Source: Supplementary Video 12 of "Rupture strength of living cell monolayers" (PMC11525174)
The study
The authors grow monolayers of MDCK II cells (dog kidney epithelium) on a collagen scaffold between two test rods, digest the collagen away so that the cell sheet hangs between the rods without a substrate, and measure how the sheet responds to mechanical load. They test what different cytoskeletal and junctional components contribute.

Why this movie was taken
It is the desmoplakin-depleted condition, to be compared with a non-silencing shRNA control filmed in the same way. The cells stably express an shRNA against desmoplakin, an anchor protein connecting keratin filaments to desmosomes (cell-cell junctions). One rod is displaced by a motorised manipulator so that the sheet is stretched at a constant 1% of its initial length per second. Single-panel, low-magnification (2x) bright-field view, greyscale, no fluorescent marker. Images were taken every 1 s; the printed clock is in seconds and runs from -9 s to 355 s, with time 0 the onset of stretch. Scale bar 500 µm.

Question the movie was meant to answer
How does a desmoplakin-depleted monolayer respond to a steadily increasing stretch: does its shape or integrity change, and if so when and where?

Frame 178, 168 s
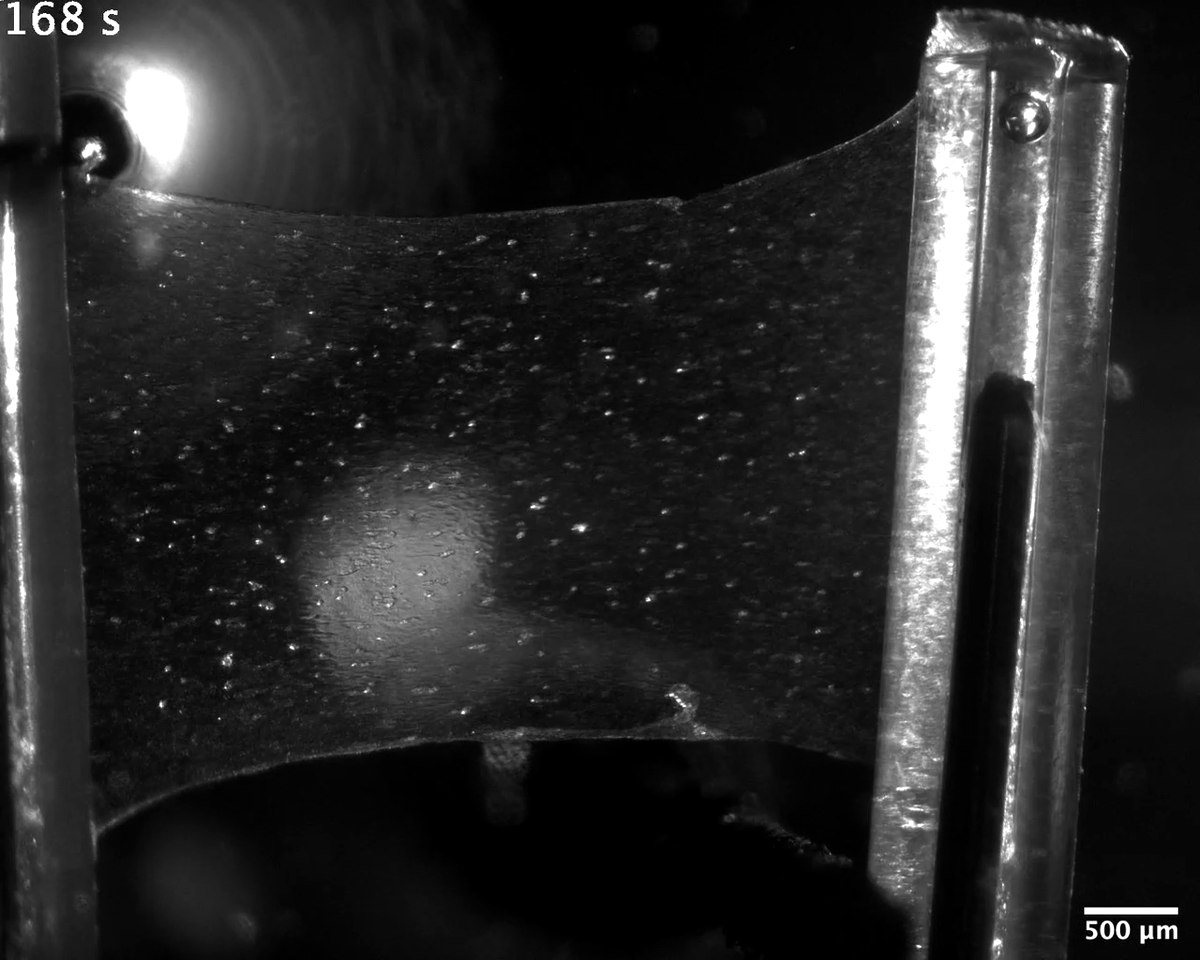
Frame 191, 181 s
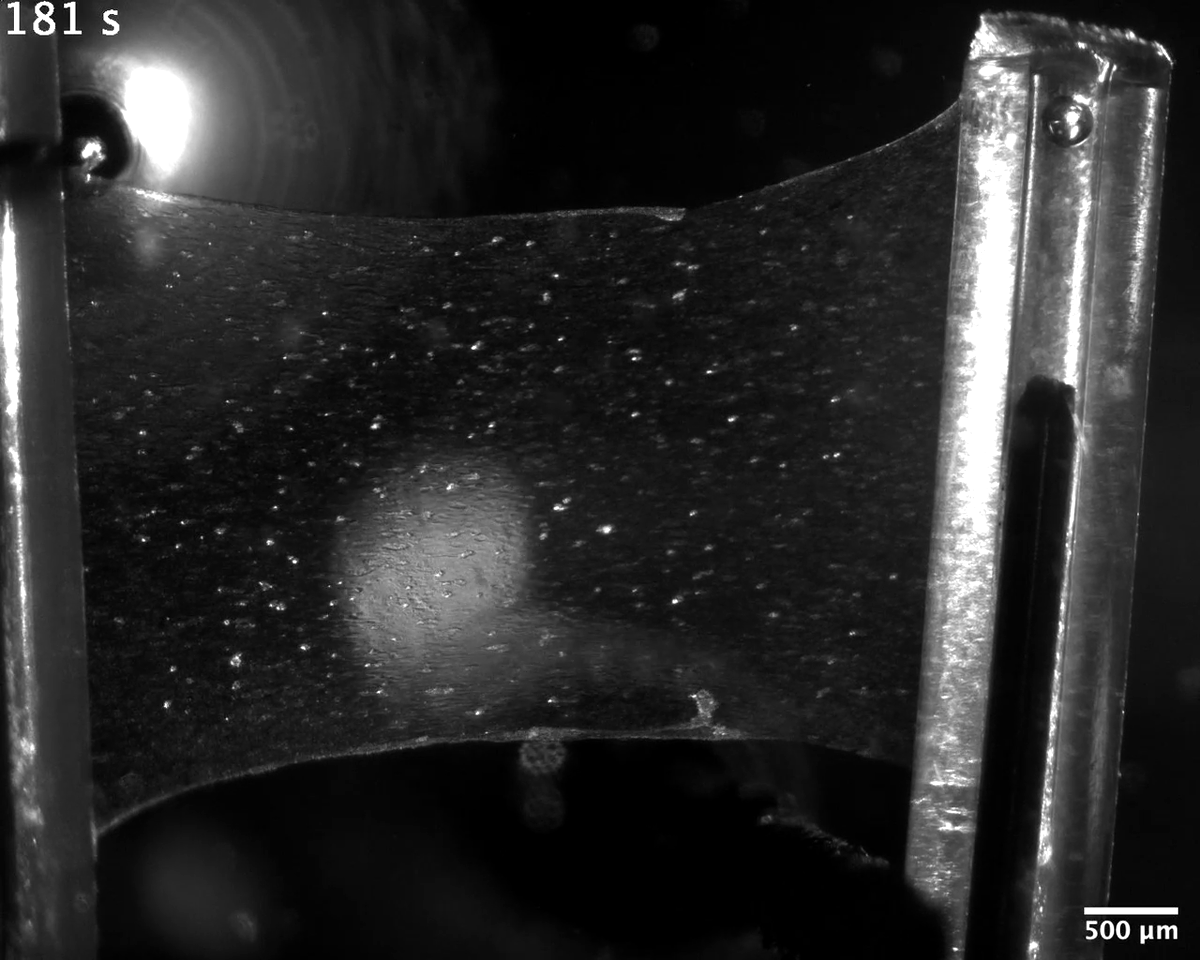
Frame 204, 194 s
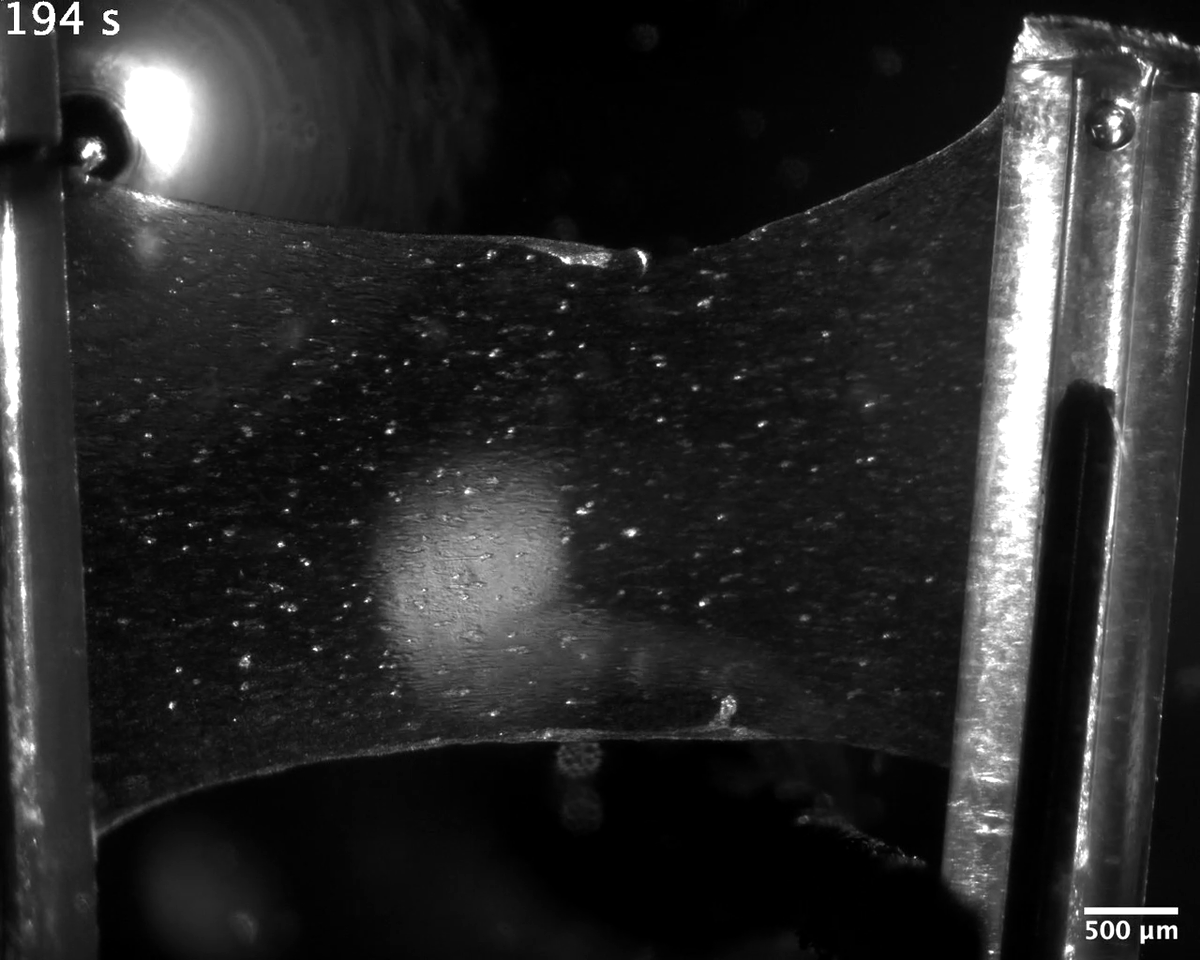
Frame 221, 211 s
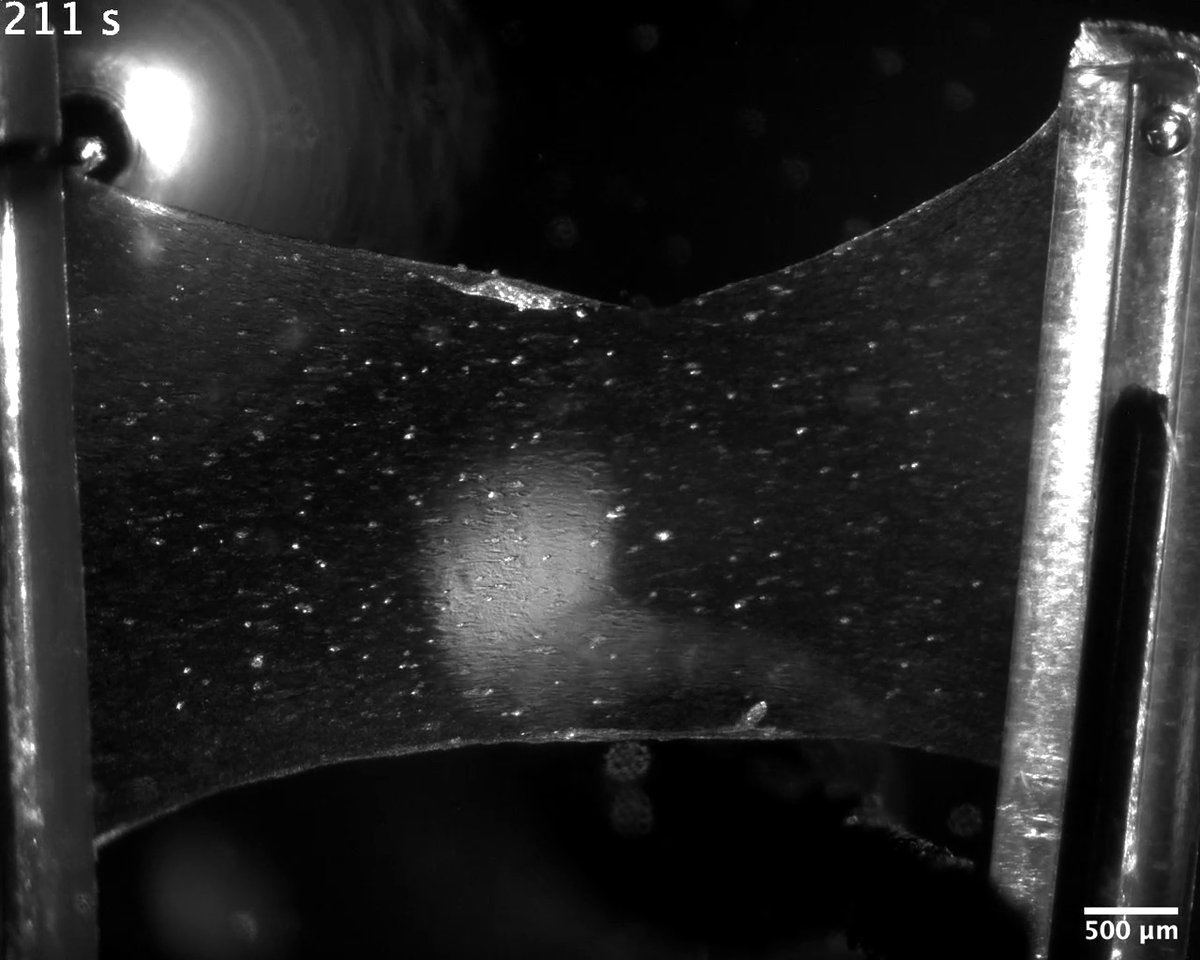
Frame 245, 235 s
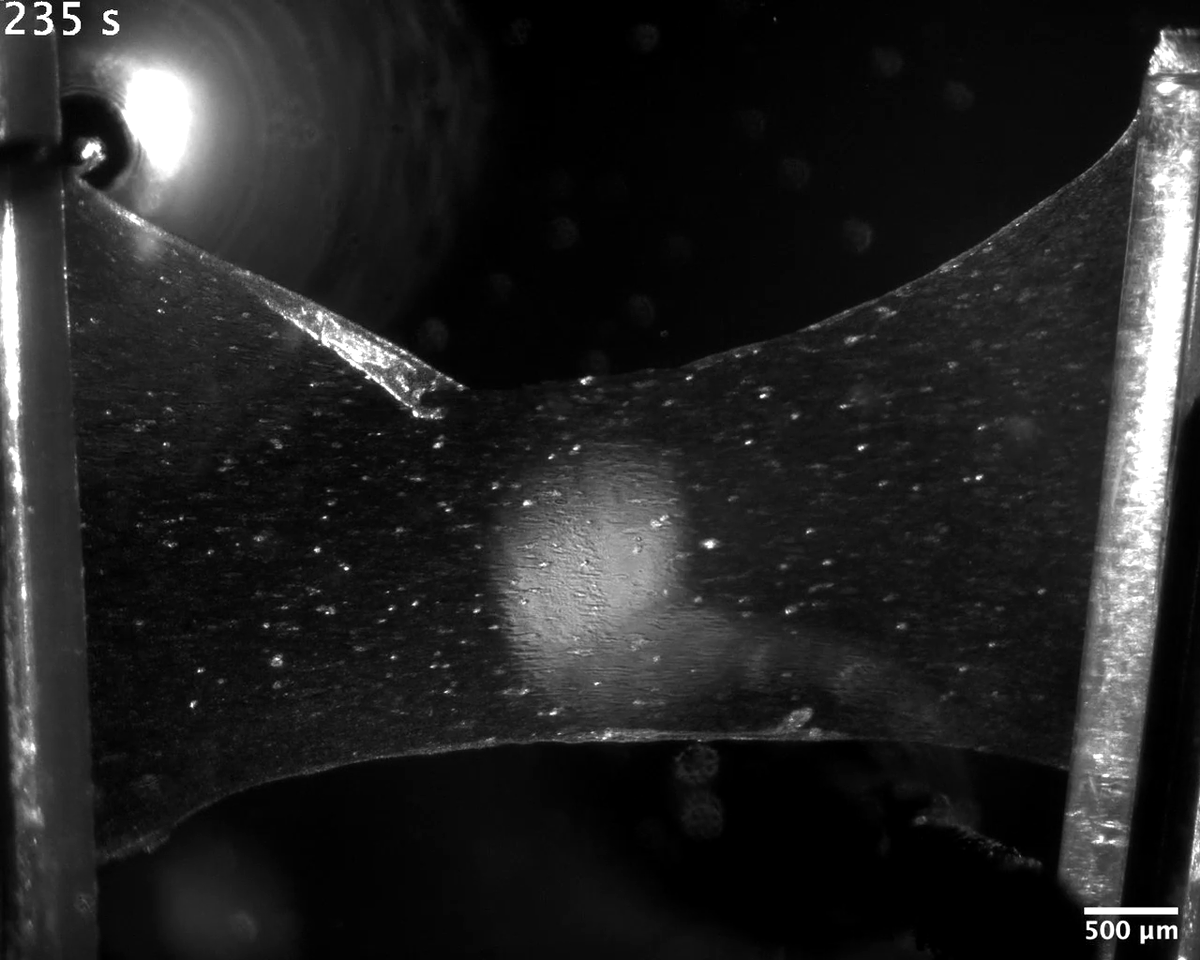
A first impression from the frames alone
The tear runs obliquely through the tissue toward the fixed rod instead of straight across the stretch axis. Seen: the nick starts about 70% of the way across the gap, but the notch hardly advances and then shifts back toward the fixed rod while the tissue is carried the other way. By 271-303 s it lies in the fixed-rod third, and at 323 s the last tissue tapers to that rod. The flank on the moving-rod side is by then several millimetres long, so much of it is probably fracture edge. Inference: the tip cuts material progressively closer to the fixed rod. Established: under uniaxial load a crack in a uniform sheet usually runs perpendicular to the load. Possible causes are uneven loading from the swivelling rod, elongated cells guiding the tear along their long sides, weaker tissue near the fixed rod (where extra tissue was drawn out), or shielding by the roll on one flank. The notes follow tear depth but not this path.

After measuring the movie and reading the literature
Tear slants through stretched cell sheet
In this one desmoplakin-depleted sheet the tear ran slantwise through the tissue from near the moving rod to near the fixed rod before cutting almost straight across, and the two other sheets seen to tear from an edge (wild type and blebbistatin) also tore obliquely but toward the moving rod.

What could not be tested comes first: the cause. There is one sheet per condition, no stress map, and the matched control (non-silencing shRNA) fails from a hole inside the sheet, not from an edge.

The first reader said that the tear in this desmoplakin-depleted sheet works its way toward the fixed rod instead of cutting straight across. On screen this could be an illusion, since tissue slides under the notch. I used bright specks as material markers and mapped the tip back to the unstretched sheet. The observation holds: the tip moves from about 78% to 3% of the gap, 1.1 mm sideways over 2.9 mm of depth, with tracking errors (median 4-8 px) well below the 214 px shift. The reader's own refutation test fails. But it is not one slanted line. Frames 172-270 are oblique, 34 degrees off straight-across unstretched and 57 degrees in the stretched sheet. Frames 270-318 cut nearly straight across (4 and 17 degrees). A final lurch is poorly measured. In the oblique part the tear undercuts a bright rolled strand on the fixed-rod flank, which then retracts.

The proposed causes do poorly. Before tearing, tissue by the fixed rod was not stretched more than elsewhere, and the principal stretch lies within about 9 degrees of the load. The rod moves about 12% faster at its top, which may explain where the nick starts but not where it goes. Elongated cells could guide the first leg, but the second crosses similarly oriented texture.

Only two of five other movies show a tear from an edge. Wild type has an oblique leg of 31 degrees toward the moving rod, then reverses. Blebbistatin, with a camera jump corrected, runs net toward the moving rod with one back-step. So 3 of 3 edge tears are oblique, while running toward the fixed rod repeats in 0 of 2. DMSO, which I first counted as an edge tear, begins as a hole and first cuts nearly straight. In all three edge tears net motion is toward the rod farther from the nick, but I saw this afterwards and three can agree by chance.

The paper already says that cracks follow a complex path with no apparent preferred directionality, and plots one wild-type path in the camera frame. Figs 1 and 4 and Extended Data Fig. 6 show stills without paths. Sideways cracking is known in rubber. What is new is small: three tear paths in tissue coordinates.

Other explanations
1. Elongated cells guide the tear along their long axes (sideways cracking), about 25% as main cause. For: pre-tear principal stretch 2.1-2.6, within about 9 degrees of the load axis; texture near the tip tilted 3-25 degrees, coherence 0.2-0.5; the first leg lies nearer that axis than straight-across. Against: the second leg crosses similarly oriented texture almost at right angles. Cell outlines are not resolved at 2x; texture is only a proxy.

2. Uneven loading by the swivelling rod, about 10%. For: rod edge moves about 3.25 px/frame at the top, 2.90 at the bottom; highest local stretch, 2.57 (n=8 specks), is in the top strip by the moving rod, where the nick starts. Against: the tear leaves that region for less stretched tissue; wild type and blebbistatin run the other way with a tilting rod.

3. Weak or drawn-out tissue at the fixed rod, about 5% for the main leg. Against: pre-tear stretch there is 2.08-2.23, not above the rest. It may matter at the end: local stretch about 8 at frame 328.

4. Frame-of-reference effect only, under 3%: excluded by back-mapping.

5. Desmoplakin loss redirects the tear, about 5%: oblique paths occur in wild type and blebbistatin. The matched NS control failed from a hole, so this is not excluded by a matched comparison.

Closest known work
Nearest: PMC11525174, the source (opened; checks, figures 20-22, 42, 43). Same: complex, non-directional crack paths, one wild-type path plotted. Differs, and all that is left as new: the path in tissue coordinates, for one DSP sheet (two legs), one wild-type and one blebbistatin sheet.

PMC11649574 (opened at passages): sideways cracking in elastomers, a crack deviating along the load because resistance across the stretch is higher. Same: deviation toward the load axis at large stretch. Differs: synthetic rubber; there the crack arrests, here the tear goes on across.

PMC6377632 and PMC4389263 (not opened; abstracts): tear resistance of collagenous tissue and of skin, by fibre reorientation.

Searches 31, 32, 37 and 39 found no other paper on crack paths in suspended epithelia; they cover only open-licence titles and abstracts.

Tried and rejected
Correction to my first report: DMSO is not an edge tear. Close frames show a hole inside the sheet by the moving rod, under an intact upper edge, so 'four of four' becomes 3 of 3. Its first cut was also nearly straight (about 16-17 degrees off straight-across), and its mapping fails from frame 1537 (11 specks, errors 30-54 px), so it is dropped.

The blebbistatin map was redone with the 101 px camera jump at frames 1414-1417 removed (forward-backward errors 0.1-0.5 px median). It keeps the net run toward the moving rod but shows a back-step, against a simple one-way rule.

Rejected: frame-of-reference effect; fixed rod as attractor; excess pre-tear stretch at the fixed rod. Automatic rod-edge detection failed in late frames, so gap fractions use frame 1.

Not possible here: stress at the tip, repeat DSP or NS edge tears, swapped rods.

